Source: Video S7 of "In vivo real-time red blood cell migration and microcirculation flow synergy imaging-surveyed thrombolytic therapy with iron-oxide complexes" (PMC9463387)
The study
The authors induce a thrombus in a leg vessel of anaesthetised ICR mice with ferric chloride, give urokinase alone or urokinase on iron-oxide nanoparticles (IPN@UK), and follow blood flow with label-free capillary microscopy (CM) and laser speckle imaging.

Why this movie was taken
It is the first CM recording listed for the urokinase group, taken after removal of the epidermis; the other five in the set are taken 10 min to 12 h after urokinase injection. The caption does not say so, but it appears to be the reference recording before thrombus and drug. Single greyscale panel, no dye or label: 420 nm LED light, crossed polarizers, contrast from absorption by red blood cells, so blood should look dark. The camera runs at 60 frames per second; whether the file keeps that rate is not stated. No clock or scale bar is visible in the frames supplied. Which vessel is in view is not stated.

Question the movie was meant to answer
Is blood moving in the vessels in view in this recording, and if so, where, in which direction and how steadily?

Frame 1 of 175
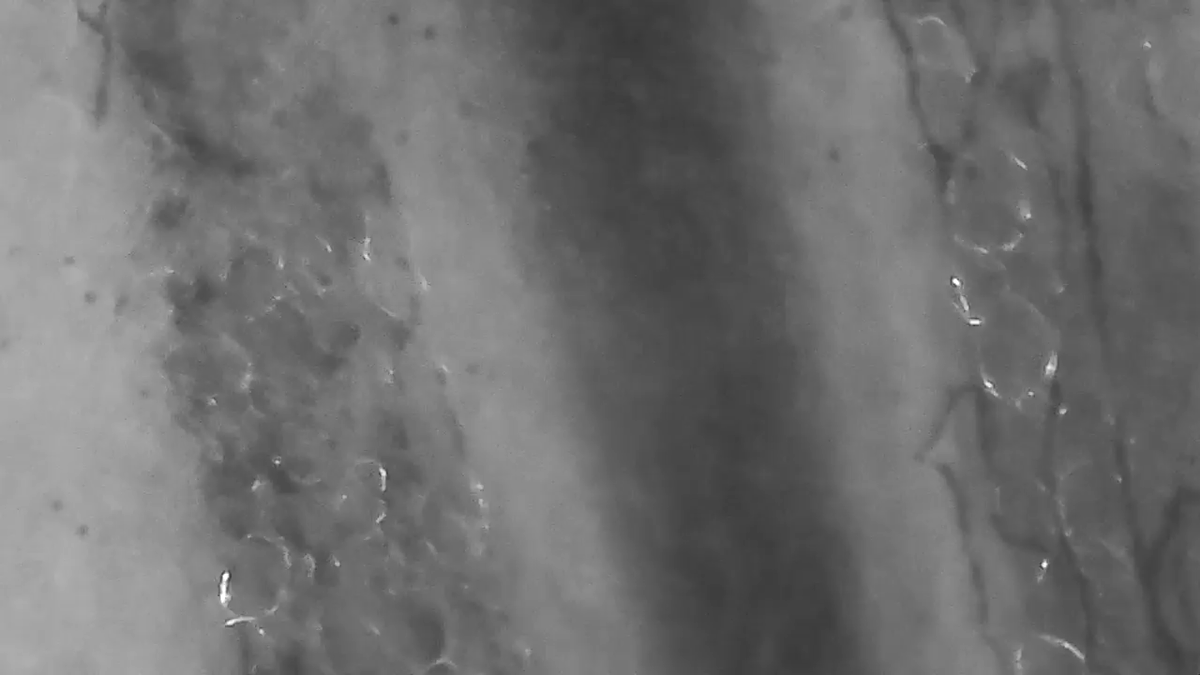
A large blood vessel crosses this exposed mouse leg tissue, filled with red cells whose haemoglobin absorbs strongly at 420 nm, so the lumen appears as a broad dark column. Its soft edges suggest that it lies below the focal plane; whether it is an artery or a vein cannot be told from this frame. Paler tissue, probably connective tissue around the vessel, borders it on both sides. Beyond that lie clusters of rounded cells with glinting rims, most likely adipocytes, and in one of these fat strips thin dark lines run between the cells, probably the capillaries and small venules that supply them.

Normally the heart's pressure drives red cells through the large vessel and, more slowly, through such microvessels. In the wider study, ferric chloride injures the vessel so that a thrombus forms, and urokinase then converts plasminogen to plasmin, which digests fibrin. This recording appears to be the reference before either.

For now, the large vessel holds a continuous column of blood, with no obvious plug or empty stretch in view. Filled does not mean flowing, though: stagnant blood would absorb just as well. The faint mottling inside the column could be uneven red-cell packing or compression, and only its displacement in later frames can show flow and direction.

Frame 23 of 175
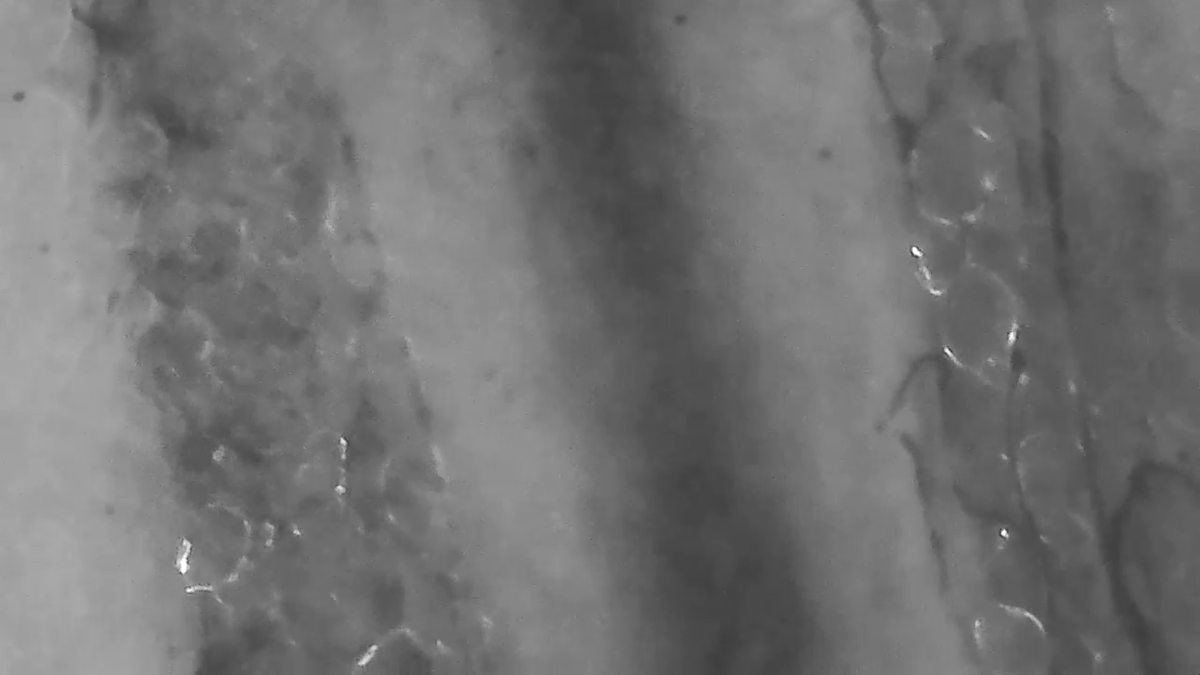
The large vessel loses red cells from its column at every level in view, and by more than a third at the narrowest end. Measured against the fat beside it, the column draws in from both sides, somewhat more on the side of the large fat cells at the narrowest end; much of the apparent one-sidedness comes from both fat strips drifting sideways together. The loss comes in two steps, a quick narrowing over the first eight frames, a small rebound, then a second narrowing to the end. The fat strips keep their spacing, so this is not general tissue shrinkage. If the file keeps 60 frames per second, the interval lasts about 0.4 s, probably too fast for smooth-muscle constriction.

The column also pales as it thins while its edges stay about equally soft, which fits blood leaving the lumen better than a change of focus. The pale borders I called connective tissue may therefore include yielding vessel wall or cell-poor lumen. This favours displaced blood, but no patch can be followed along the vessel, leaving direction unresolved. The microvessels among the fat cells stay filled, without visible gaps.

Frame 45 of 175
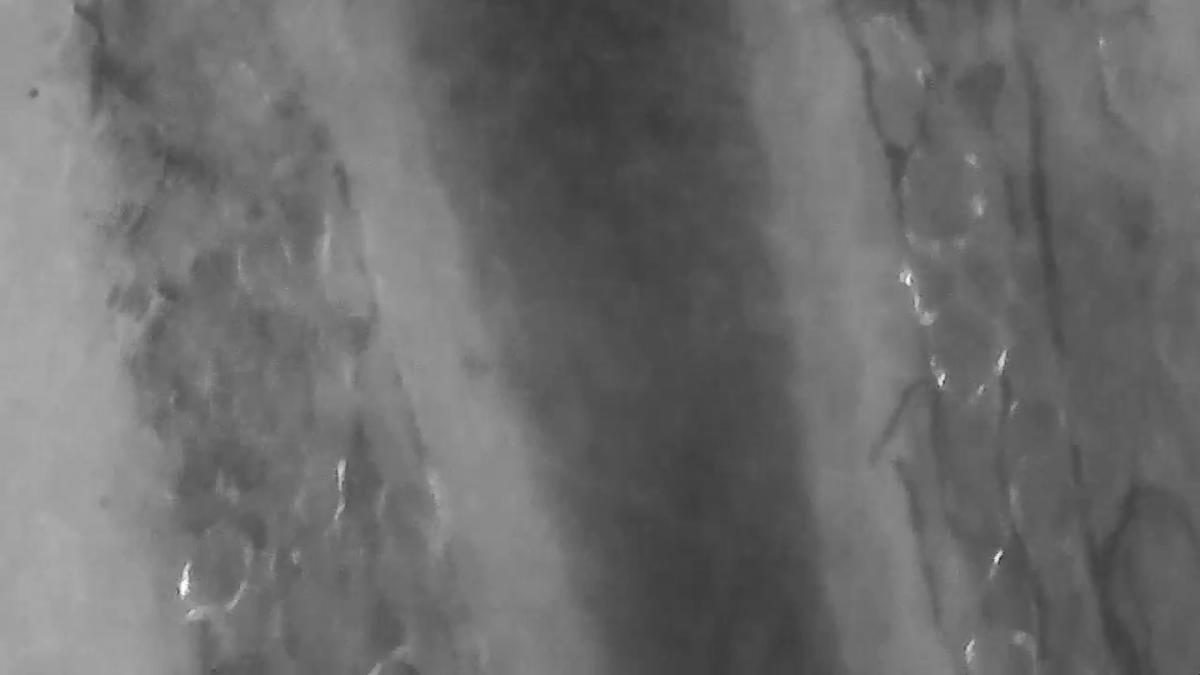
The red cells now refill the large vessel and push its column outward on both sides, past its starting calibre. At the end that had been narrowest the column doubles in width and ends about 30% wider than at the start; the far end gains about a quarter and ends only slightly wider. About two thirds of the gain comes in the first half of the interval, then it slows. The two fat strips draw together by only about 1%, so the column expands into the pale borders, supporting the idea that these include yielding vessel wall or cell-poor lumen.

Such quick, reversible filling argues against a fixed obstruction here and implies that blood is displaced along the vessel or into its branches. Defocus fits poorly, because the column's edges stay about equally soft throughout, and tilt fits poorly because halving a width would need a steep tilt that the fat does not show. At 60 frames per second, narrowing and refilling span about 0.75 s, slower than a mouse heartbeat but possible for a breath, or for pressure on the limb being applied and released. A swing this large would suit a compliant vein, though this is a guess. All levels refill within about three frames of one another, so the greater widening at one end does not reveal which end fills first.

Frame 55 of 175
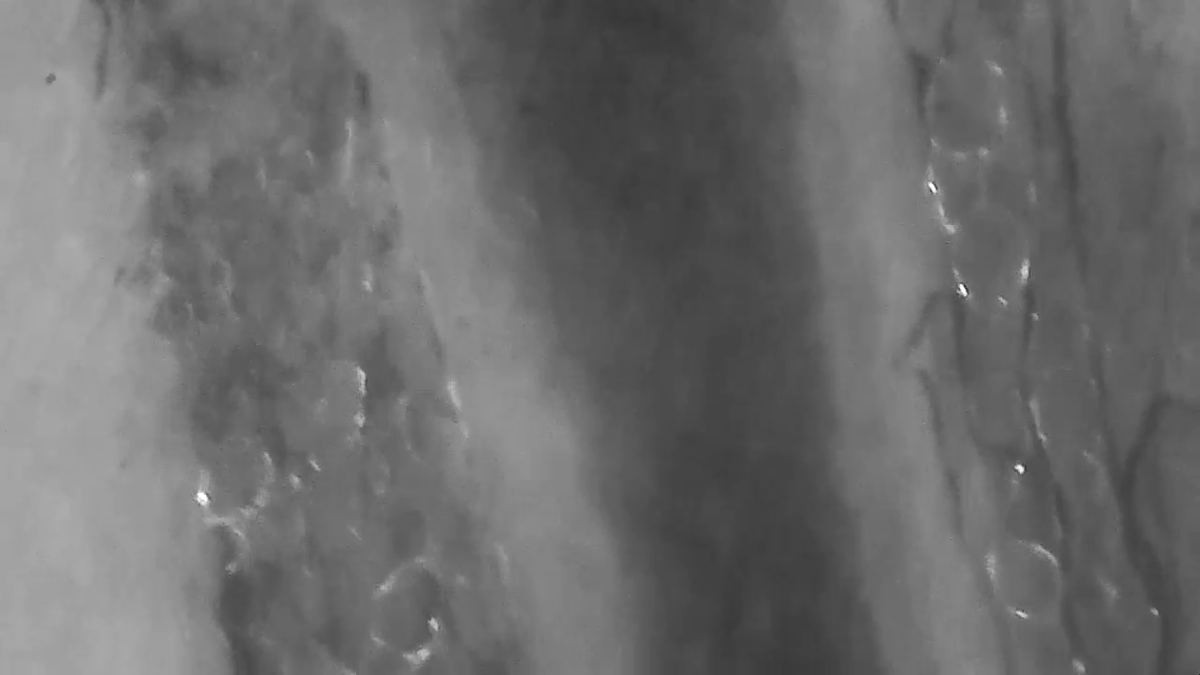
The large vessel stays well filled while the surrounding tissue is carried mainly along the vessel's own axis. Its red-cell column widens by a few percent more at the start, then holds that calibre beside the same fat cells, so the refilled state persists through this movement. Both fat strips travel the same way by similar amounts, shifting early, nearly pausing, then jumping again at the end. That is probably breathing, a muscle twitch or slippage of the preparation, not flow.

Adipocyte rims beside the vessel are crisp while the tissue pauses and streak when it jumps, which is motion blur and gives no reason to think that the tissue changed depth. Sliding alone leaves the column's width almost unchanged here, so the earlier narrowing and widening needed something more than sliding, most likely blood leaving and re-entering the lumen.

The thin vessels among the fat cells ride with the tissue and show no clear gaps. The dark pattern along them keeps its place against the walls, and no red-cell patch visibly advances in the large vessel, so through-flow and its direction remain unproven.

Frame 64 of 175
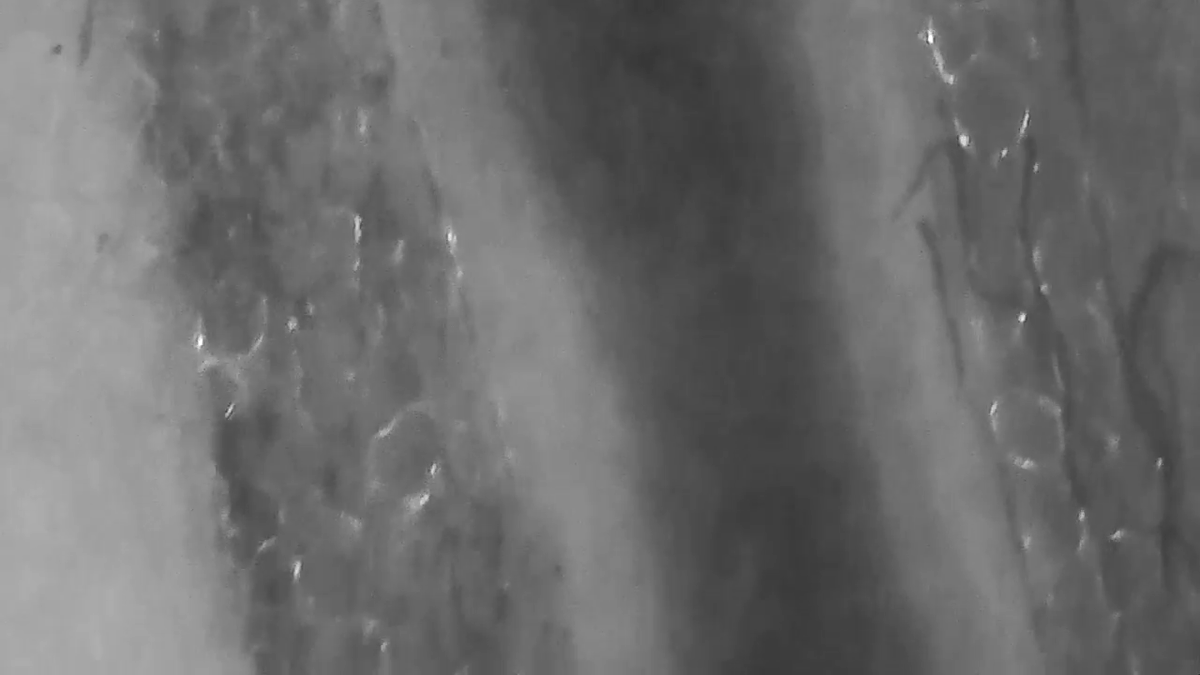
The large vessel stays filled and shows no clear change in calibre while the whole tissue keeps sliding along its length. Adipocytes on both sides and the thin forked vessel beside them travel in the same direction by nearly equal distances. They start slowly, surge so that the cell rims streak along the direction of travel, then continue more slowly without turning back. Measured beside the same fat cells, the red-cell column keeps about the same width and edges, so its apparent sideways shift comes from an oblique vessel sliding past.

Breathing, which I suggested earlier, now looks less likely than a slipping limb or an operator moving along the vessel, because this travel is one-way and nearly uniform. The column's slightly tapering outline travels with the fat, so vessel and fat move as one piece here; the earlier width changes, in contrast, happened beside the same fat cells and cannot be put down to new stretches entering view.

The newly exposed stretch is also filled, with no visible plug, and the microvessels still show no clear gaps. Mottling cannot be followed independently of the wall, and the motion blur would hide it anyway, so flow and its direction remain unresolved.

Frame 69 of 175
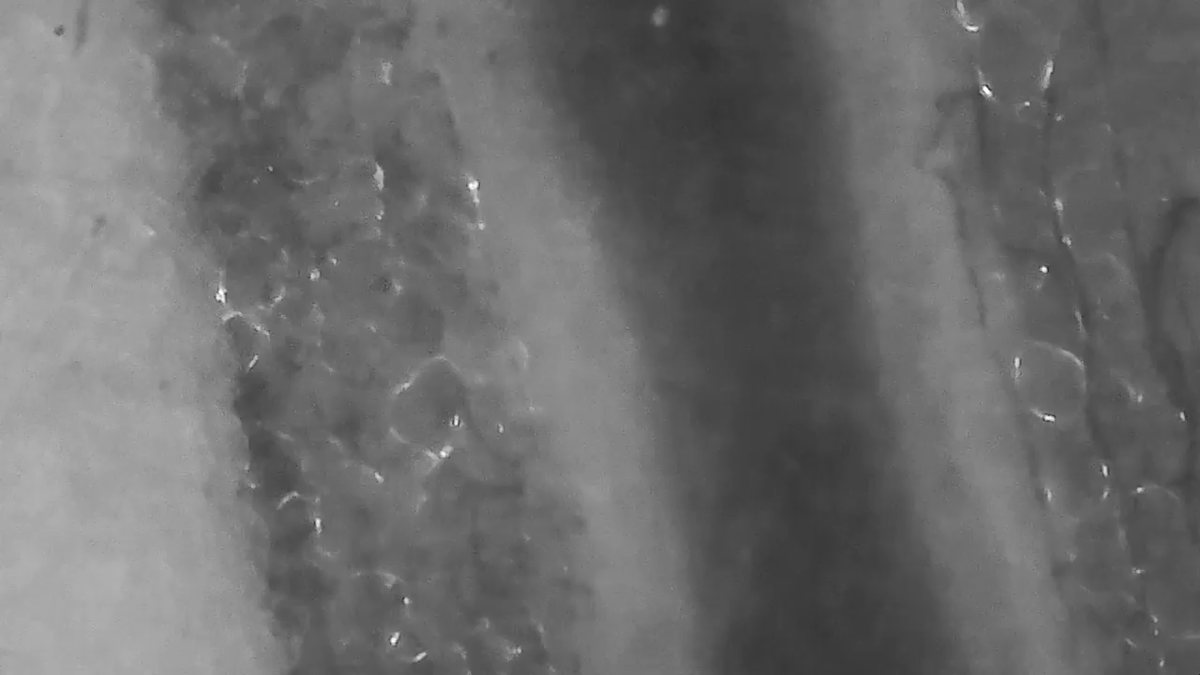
The tissue's slide along the vessel's axis slows and nearly stops, while the large vessel stays filled at about the same calibre, its edges moving roughly with the fat beside it. The fat also jolts sideways, back, and sideways again. At 60 frames per second that is too fast for breathing and probably for the heartbeat, so mechanical shaking is likelier.

Faint marks in the pale tissue beyond one fat strip travel less than half as far as the adipocytes. My earlier "nearly uniform" therefore needs correcting: layers may be shearing past each other, which favours a slipping preparation over simple repositioning of the view.

As the slide slows, more adipocyte rims become clear, yet the forked microvessel fades, probably through focus rather than loss of red cells. A small pale spot appears over the blood column near the end and does not follow the last sideways jolt. It could be a surface glint or something within the blood, but it barely moves, so flow and its direction remain unresolved.

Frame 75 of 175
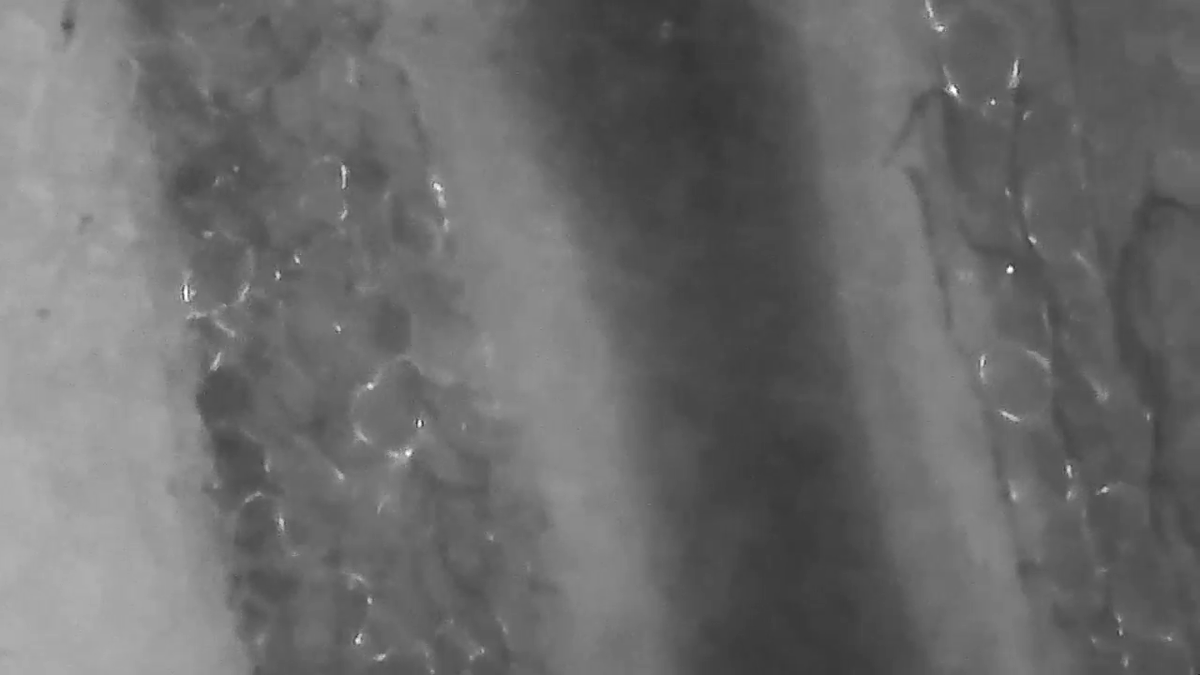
The red cells still fill the large vessel at an unchanged calibre, and now that the slide along its axis has essentially stopped, the fat and the vessel mainly move sideways together. The adipocytes shift, partly recoil, then shift again within six frames, while marks in the pale tissue beyond move less than half as far. That again points to mechanical shaking with shear between layers, not to a pulse widening the vessel.

By the end, the forked microvessel beside the fat is darker and more continuous, with a side branch now traceable between the adipocytes, whose rims sharpen too. This supports my reading that its earlier fading was loss of focus; its red cells had probably been there throughout.

The pale spot over the blood column stays nearly fixed while the vessel shifts beneath it, then dims, so it is probably a surface or optical glint. No red-cell pattern visibly travels along either vessel, leaving flow and direction unresolved.

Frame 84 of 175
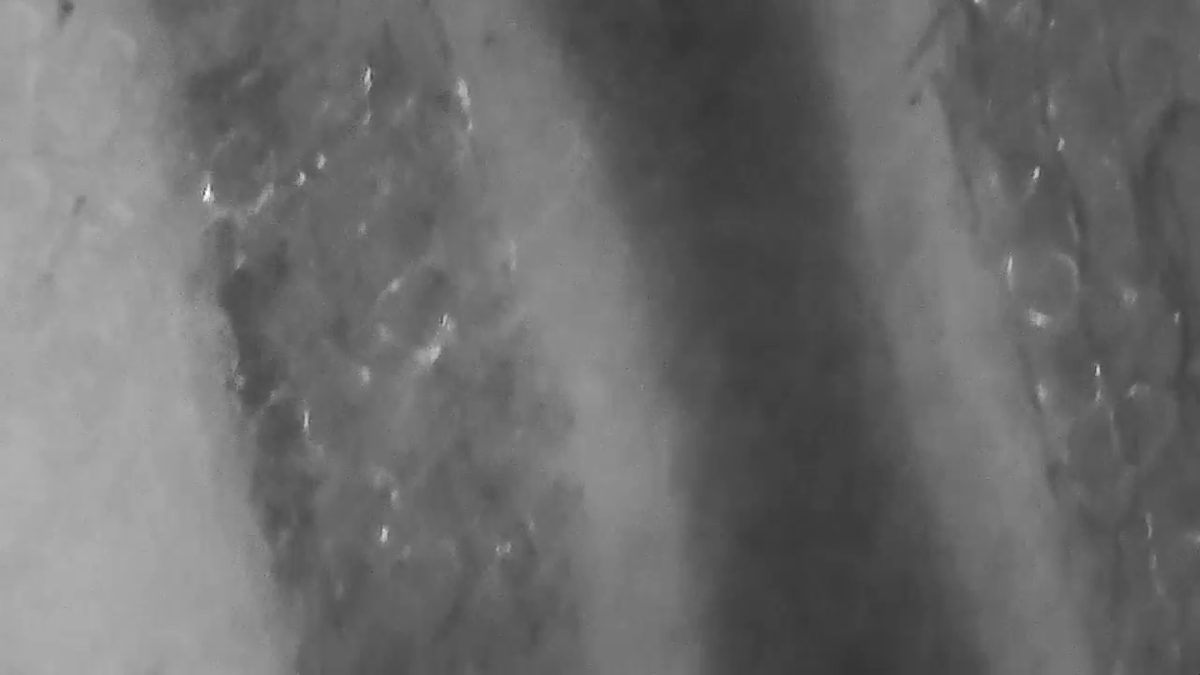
The tissue begins sliding along the large vessel's axis again, and the vessel stays filled with red cells at much the same calibre. The adipocytes move a little at first, nearly pause, then speed up over the last few frames. Matching cells on both sides of the vessel travel almost equal distances, with the sideways jolts continuing. The blood column's sideways shift is about what an oblique vessel carried with this fat would show, so neither dilation nor extra filling is needed to explain it.

Marks in the pale tissue beyond one fat strip again lag far behind, so layers are probably still shearing. As the adipocyte rims blur, faint rounded outlines emerge in that pale tissue, possibly fat cells at another depth coming into focus. The forked microvessel and its side branch fade again, more likely from defocus than red-cell loss.

No red-cell pattern moves independently of the walls, so flow and direction remain unresolved.

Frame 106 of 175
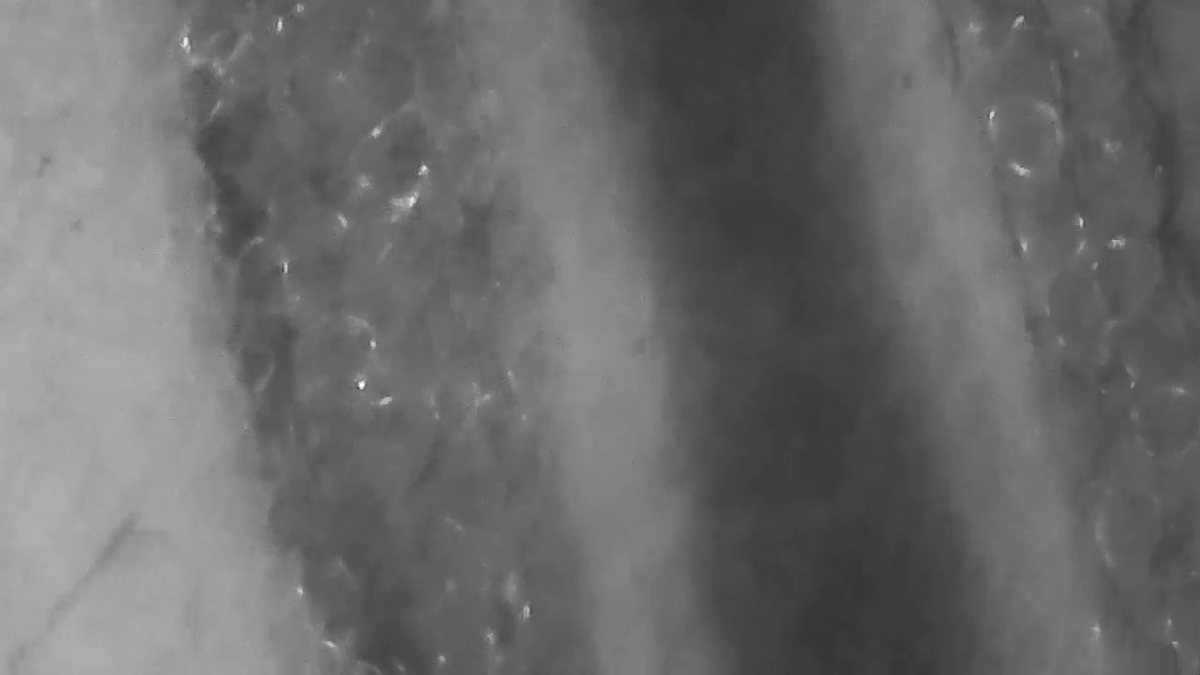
The large vessel stays filled with red cells at about the same calibre while the tissue slides further along its axis. The adipocytes on both sides travel nearly equal distances: a rapid move first, then a long slow phase with small sideways jolts, then a faster move at the end. This stop-and-go, one-way travel fits a slipping limb or repositioning better than heartbeat or breathing.

A thin oblique dark line, probably a small vessel, enters the pale tissue beyond the fat and travels most of the way with the adipocytes, whereas small dark specks there and beside the large vessel barely follow. I therefore overread the lagging marks as tissue shear; some are more likely specks on an overlying surface or the optics.

The microvessel along the fat's edge becomes distinct with the adipocyte rims, then both soften again, so focus explains this better than red-cell loss. No red-cell pattern advances relative to a wall, leaving flow and direction unresolved.

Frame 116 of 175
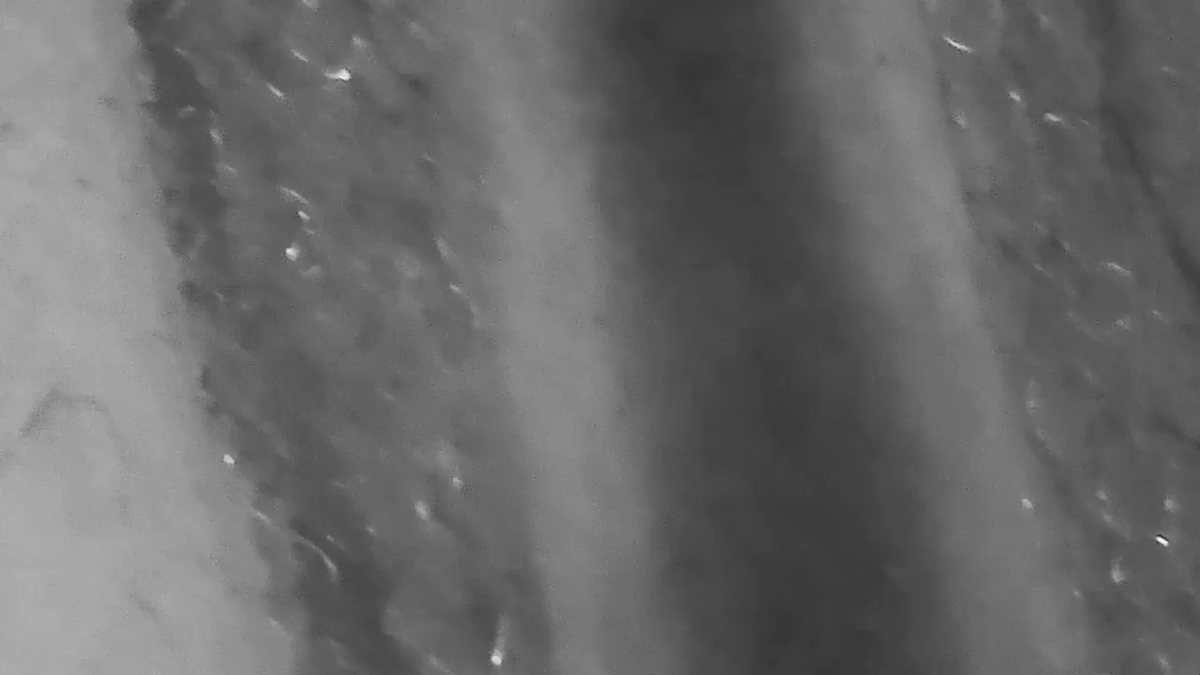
The tissue shakes and then surges along the large vessel's axis, while its red-cell column keeps about the same calibre when compared beside the same fat cells. The adipocytes advance slightly, recoil, then accelerate over the last few frames, their rims streaking along the line of travel. Reversals within a few frames, about 0.17 s for the whole interval if the file keeps 60 frames per second, are too brief for a breathing cycle and suggest handling or mechanical disturbance.

The thin dark line in the pale tissue, probably a small vessel, now moves nearly as far as the adipocytes on both sides of the large vessel, further weakening my earlier shear reading. It also shows a bend into a second, fainter limb. Beyond the opposite fat strip's edge, another thin vessel appears as a darker, continuous line, probably because a new stretch has entered view and focus.

These vessels contain blood, but no red-cell pattern advances relative to a wall, so flow and direction stay unresolved.

